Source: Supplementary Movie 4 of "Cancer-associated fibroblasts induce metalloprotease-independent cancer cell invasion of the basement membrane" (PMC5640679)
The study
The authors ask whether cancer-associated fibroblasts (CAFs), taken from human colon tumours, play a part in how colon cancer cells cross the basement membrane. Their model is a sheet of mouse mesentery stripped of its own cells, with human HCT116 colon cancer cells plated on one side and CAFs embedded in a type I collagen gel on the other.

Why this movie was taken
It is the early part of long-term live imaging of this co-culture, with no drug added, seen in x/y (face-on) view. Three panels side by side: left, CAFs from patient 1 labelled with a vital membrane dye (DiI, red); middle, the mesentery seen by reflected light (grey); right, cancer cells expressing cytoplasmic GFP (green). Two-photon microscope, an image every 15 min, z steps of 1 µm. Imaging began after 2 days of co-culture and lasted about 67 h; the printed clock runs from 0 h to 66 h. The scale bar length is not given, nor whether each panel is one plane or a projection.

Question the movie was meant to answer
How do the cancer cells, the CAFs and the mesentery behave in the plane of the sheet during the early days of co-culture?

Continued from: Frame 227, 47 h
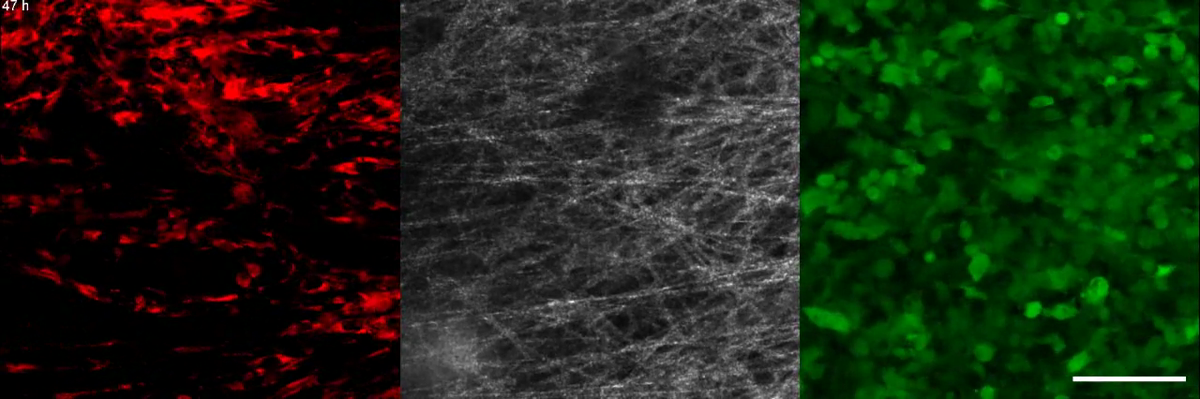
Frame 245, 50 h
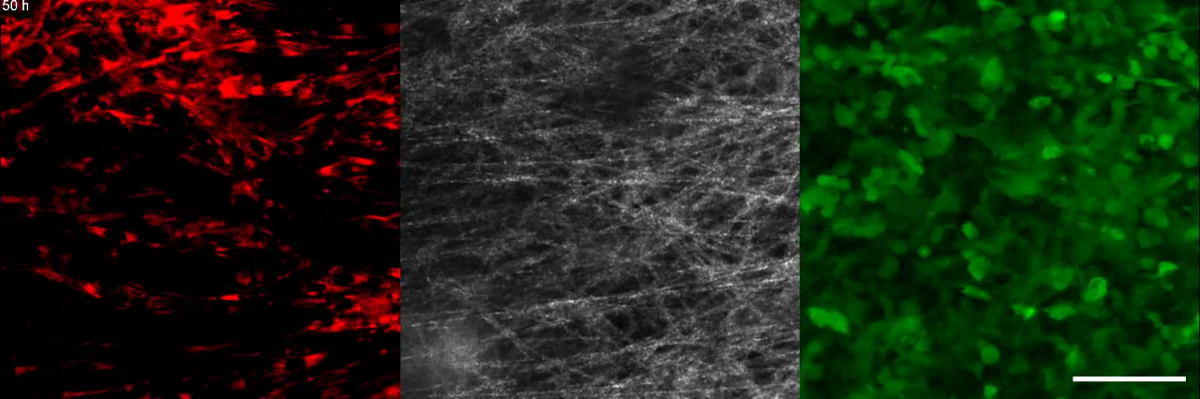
The CAFs swing back from rounding to spreading and rejoin the cluster. The compact body left by the retracted strand flattens from about 49 h and draws out into a jagged spindle with processes on both sides, so it was a viable, contracted CAF. Above it, separate processes align end to end into a long oblique cable by 50 h, probably through renewed adhesion and shared actomyosin pulling. The round body at the cluster's lower tip becomes angular by about 48 h, supporting reversible retraction, and the flank behind it opens into a fan of fine processes. The round bodies of the chain also give way to elongated profiles, although focus may contribute. The large oval CAF, already reduced to a stalk, is no longer distinct by 50 h; it has thinned, merged or left the plane.

The very bright CAF stays anchored, but the mesentery's dim patch beneath it does not keep enlarging, which weakens the case for progressive fibre displacement. The main fibres hold.

In the HCT116 layer, darker spaces become clearer left of centre beside broad, faintly streaked cells. Cells may be spreading or separating there, but depth could also explain it, and no crossing is shown.

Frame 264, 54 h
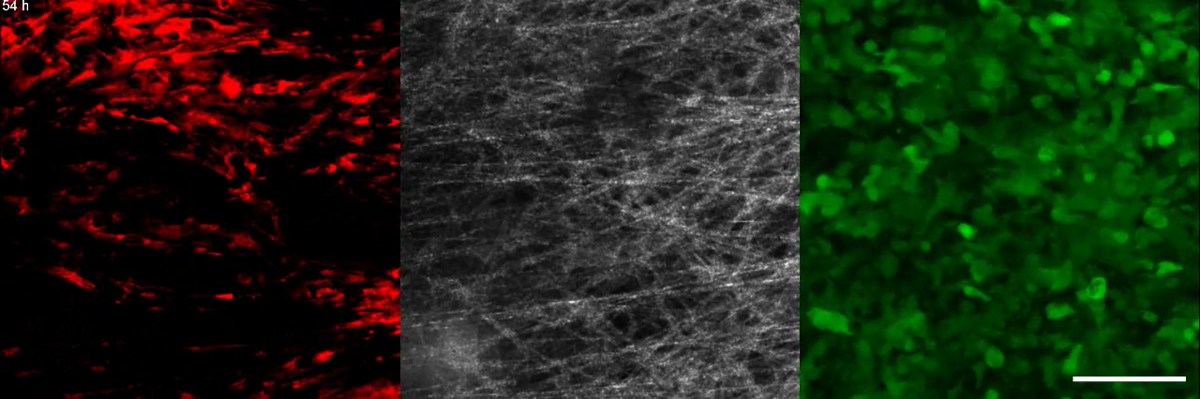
The CAFs convert broad contacts into a few narrow, probably load-bearing ones. The spindle that arose from the contracted body keeps elongating until about 52 h, then becomes a smooth, slightly beaded strand along the edge of the cell-poor area, so its re-spreading lasted. At the cluster's lower tip, the angular CAF thins into a branched form joined to the flank by a stalk from about 52 h. Above it, the fan of fine processes gives way to loops around dye-free spaces, one of which keeps its rim, perhaps a nucleus or an enclosed pocket.

The very bright CAF draws in its broad sides and becomes a compact oval without leaving its place. This suggests partial loss of adhesion, though the row of small DiI-labelled bodies beside it stays where it was. The mesentery's dim patch beneath it looks patchier and slightly filled by 54 h, as relaxing fibres, or less shadowing, would produce; the main fibres hold.

The HCT116 layer stays continuous while one round, dim-centred cell becomes compact and brighter, without visible daughters or crossing.

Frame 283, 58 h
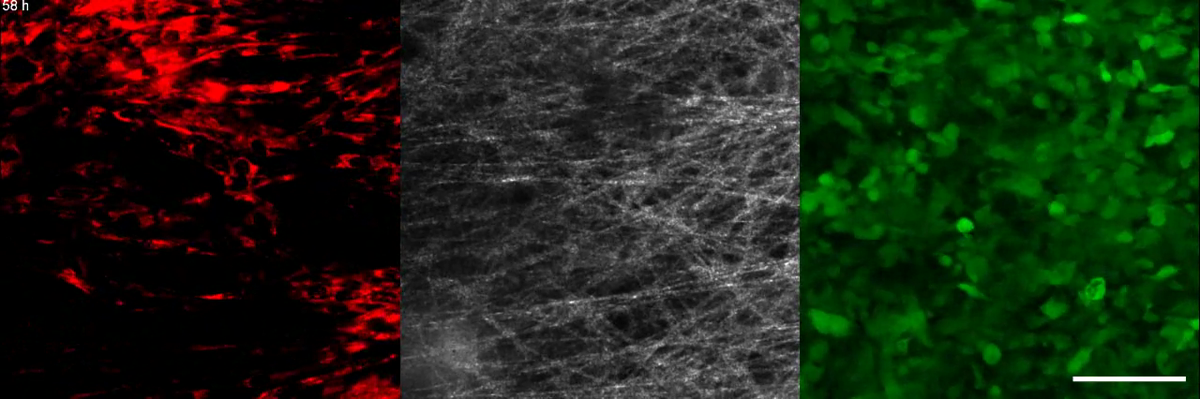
The CAFs lose the load-bearing strand along the cell-poor area while rebuilding contacts inside the cluster. The strand, which I said had lasted, thins in its middle and parts by about 56 h. Its outer piece then shortens into a hook, while the inner piece stays a straight, anchored band. A local break followed by recoil of the less anchored end fits actomyosin tension, though tension itself is not measured. At the cluster's lower tip, the loop keeps its dye-free space as the branched CAF below merges into its stalk, so this junction is stable.

The very bright CAF broadens and begins to slide toward the cluster, by about half its own width since 56 h, its first clear move since 38 h. A neighbouring mass broadens across the cluster from about 57 h until the two almost join by 58 h.

In the mesentery, a short fibre segment brightens gradually near the cell-poor area, perhaps through local alignment or tilt; the main fibres and dim patch hold.

In the continuous HCT116 layer, the compact bright cell briefly becomes lobed, then rounds again without visible daughters.

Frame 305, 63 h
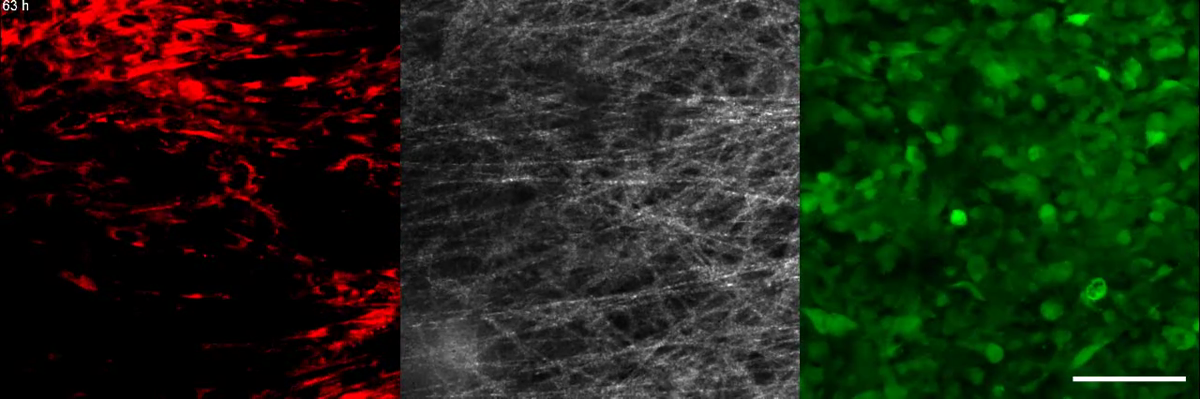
The CAFs are drawing into parallel spindles, continuing a trend under way since about 15 h (alignment index 0.19 then, 0.44 now). The mass that broadened beside the very bright CAF spans the cluster crosswise until about 60 h, opens around dye-free spaces by 61 h, then becomes an oblique spindle parallel to nearby processes by 62 to 63 h. The very bright CAF itself does not align: it stays compact and slides farther toward the cluster, so it is no longer anchored. The near-contact at 58 h did not become a lasting link. CAFs near the lower margin similarly sharpen into parallel strands. Contact guidance along collagen, with actomyosin pulling, would explain this, though depth drift may contribute.

The loop at the cluster's lower tip opens after about 61 h while its stalk lengthens into a curved strand, so the junction I called stable was not. Beyond it, a thin CAF process forms from about 61 h, pointing toward that stalk.

The mesentery's dim patch becomes more fibrous, perhaps from relaxation or less shadowing; no breach appears.

In the continuous HCT116 layer, one ring-shaped cell, recognisable in the same place since about 50 h, may hold a vacuole or an engulfed cell.

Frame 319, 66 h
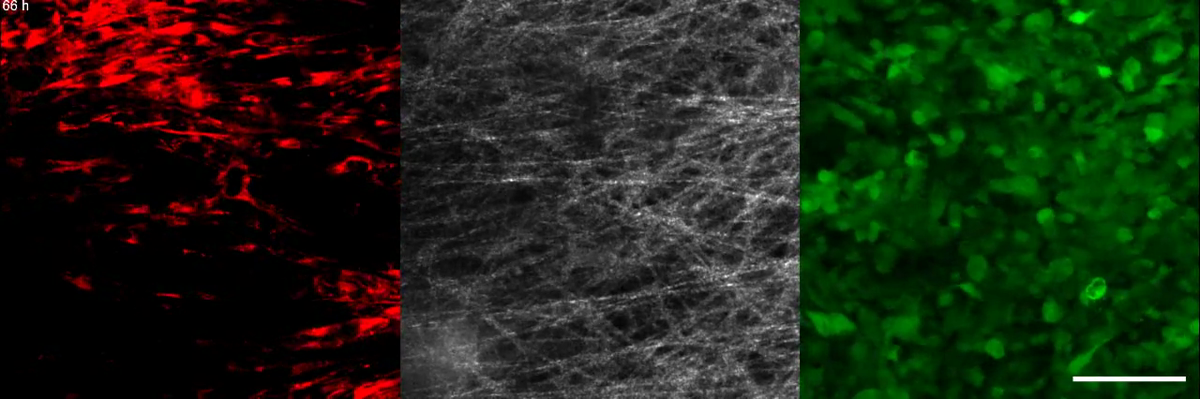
The CAFs keep their shared alignment, the strongest of the movie (index 0.48, against 0.16 at 0 h), while remaking individual contacts. At the cluster's lower tip, the loop that had opened closes within the first hour into a complete rim around an oval dye-free space, stands on splayed feet and holds to 66 h. Its opening was therefore reversible, and the space could be a nucleus or an enclosed pocket. The long strand reaching its base meanwhile breaks into short bands, while another process just below the cluster sharpens parallel to its neighbours. Adhesion turnover under actomyosin pulling would explain both, though depth drift may contribute. The oblique spindle inside the cluster shortens and blunts after about 65 h; the very bright CAF becomes angular but stops sliding.

In the HCT116 layer, a compact bright sphere dims from about 65 h, turns uneven and is reduced to a faint remnant by 66 h, without visible daughters. Death or extrusion is plausible, as is leaving the focal plane. The ring-shaped cell persists in place.

The mesentery's main fibres still hold after 66 h of CAF remodelling. No breach is evident face-on, though basement membrane damage or crossing in depth could be missed.

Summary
CAFs in collagen and HCT116 cells share the mesentery as a matrix barrier between them. The CAFs are the most changeable part. At 0 h they form a lacework cluster beside cell-poor ground scattered with round bodies. From 20 to 33 h neighbouring round bodies drift together, separate and partly re-spread, so several were probably retracted, living CAFs; one then migrates out of the field by about 41 h. From 35 to 58 h strands along the cell-poor area form, part and retract, and a compacted CAF re-spreads at 49 to 50 h. Throughout, the CAFs become more parallel: an alignment index rises gradually from 0.16 at 0 h to 0.30 at 37 h and 0.48 at 66 h. The cluster stays roughly in place, though its brightest CAF slides by more than its own width from 56 to 63 h. Cycles of adhesion, actomyosin pulling and release probably drive this. Some depth drift, and time probably skipped at about 42 h, limit how single steps can be read.

The mesentery's main fibres and crossings persist to 66 h, moving together by less than 1% of the field; only dim patches and single segments change. The HCT116 cells remain a largely continuous layer, shifting and rounding locally. One sphere that stayed round for many hours spreads and moves aside at 42 h; another fades by 66 h. Neither shows daughters.

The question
Partly answered. In the plane of the sheet, CAFs constantly extend, retract and progressively align (0, 37 and 66 h), HCT116 cells rearrange within a layer that stays put, and the fibrillar mesh holds without an evident breach (compare 0 with 66 h). CAFs therefore remodel themselves far more than they visibly remodel the mesh. The dim patch near the cluster, darkest around 47 to 50 h and more fibrous by 63 h, may reflect local fibre displacement, shadowing or depth. Face-on, the movie cannot show crossing. The side view of this kind of co-culture (Supplementary Movie 5, first 42 h) shows HCT116 cells reaching into the mesentery band from about 9 h, and thin GFP processes beneath it later, so an intact mesh face-on does not mean that nothing enters it. Basement membrane damage and the CAFs' part in it need laminin or type IV collagen labelling and a CAF-free control.

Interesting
First, CAFs end up roughly parallel to the mesentery's long fibres (within about 5° at 66 h), whose own alignment hardly changes. Contact guidance by the mesentery could do this, but in the later co-culture (Supplementary Movie 6) CAFs are just as parallel while the weakly ordered fibres run almost across them. Guidance by the gel, or tension shared among CAFs, therefore looks likelier. I am confident of the alignment, not of its cause. Rotating the sheet relative to the gel, or inhibiting myosin with blebbistatin, would test this.

Second, round DiI-labelled bodies gather near a compacting CAF (20 to 26 h), then give back most of that distance (29 h). The CAF may tow them through collagen, or they may migrate. Confidence is good for the movement and low for towing. Beads in the gel, tracked in three dimensions before and after laser-cutting the CAF, would separate these.

Third, some HCT116 cells may sit inside others. A thin rim surrounds a smaller body from 0 h until about 18 h, a ring-shaped cell stands in nearly the same place from about 50 h, and the sphere that moves aside at 42 h leaves a pale shell. Engulfed cells can survive for hours and be released in entosis (PMC10907354), but vacuoles, or a rounded cell leaving a pit, could look alike; confidence is low. Mixing cancer cells of two labels, with membrane and nuclear dyes, would tell.

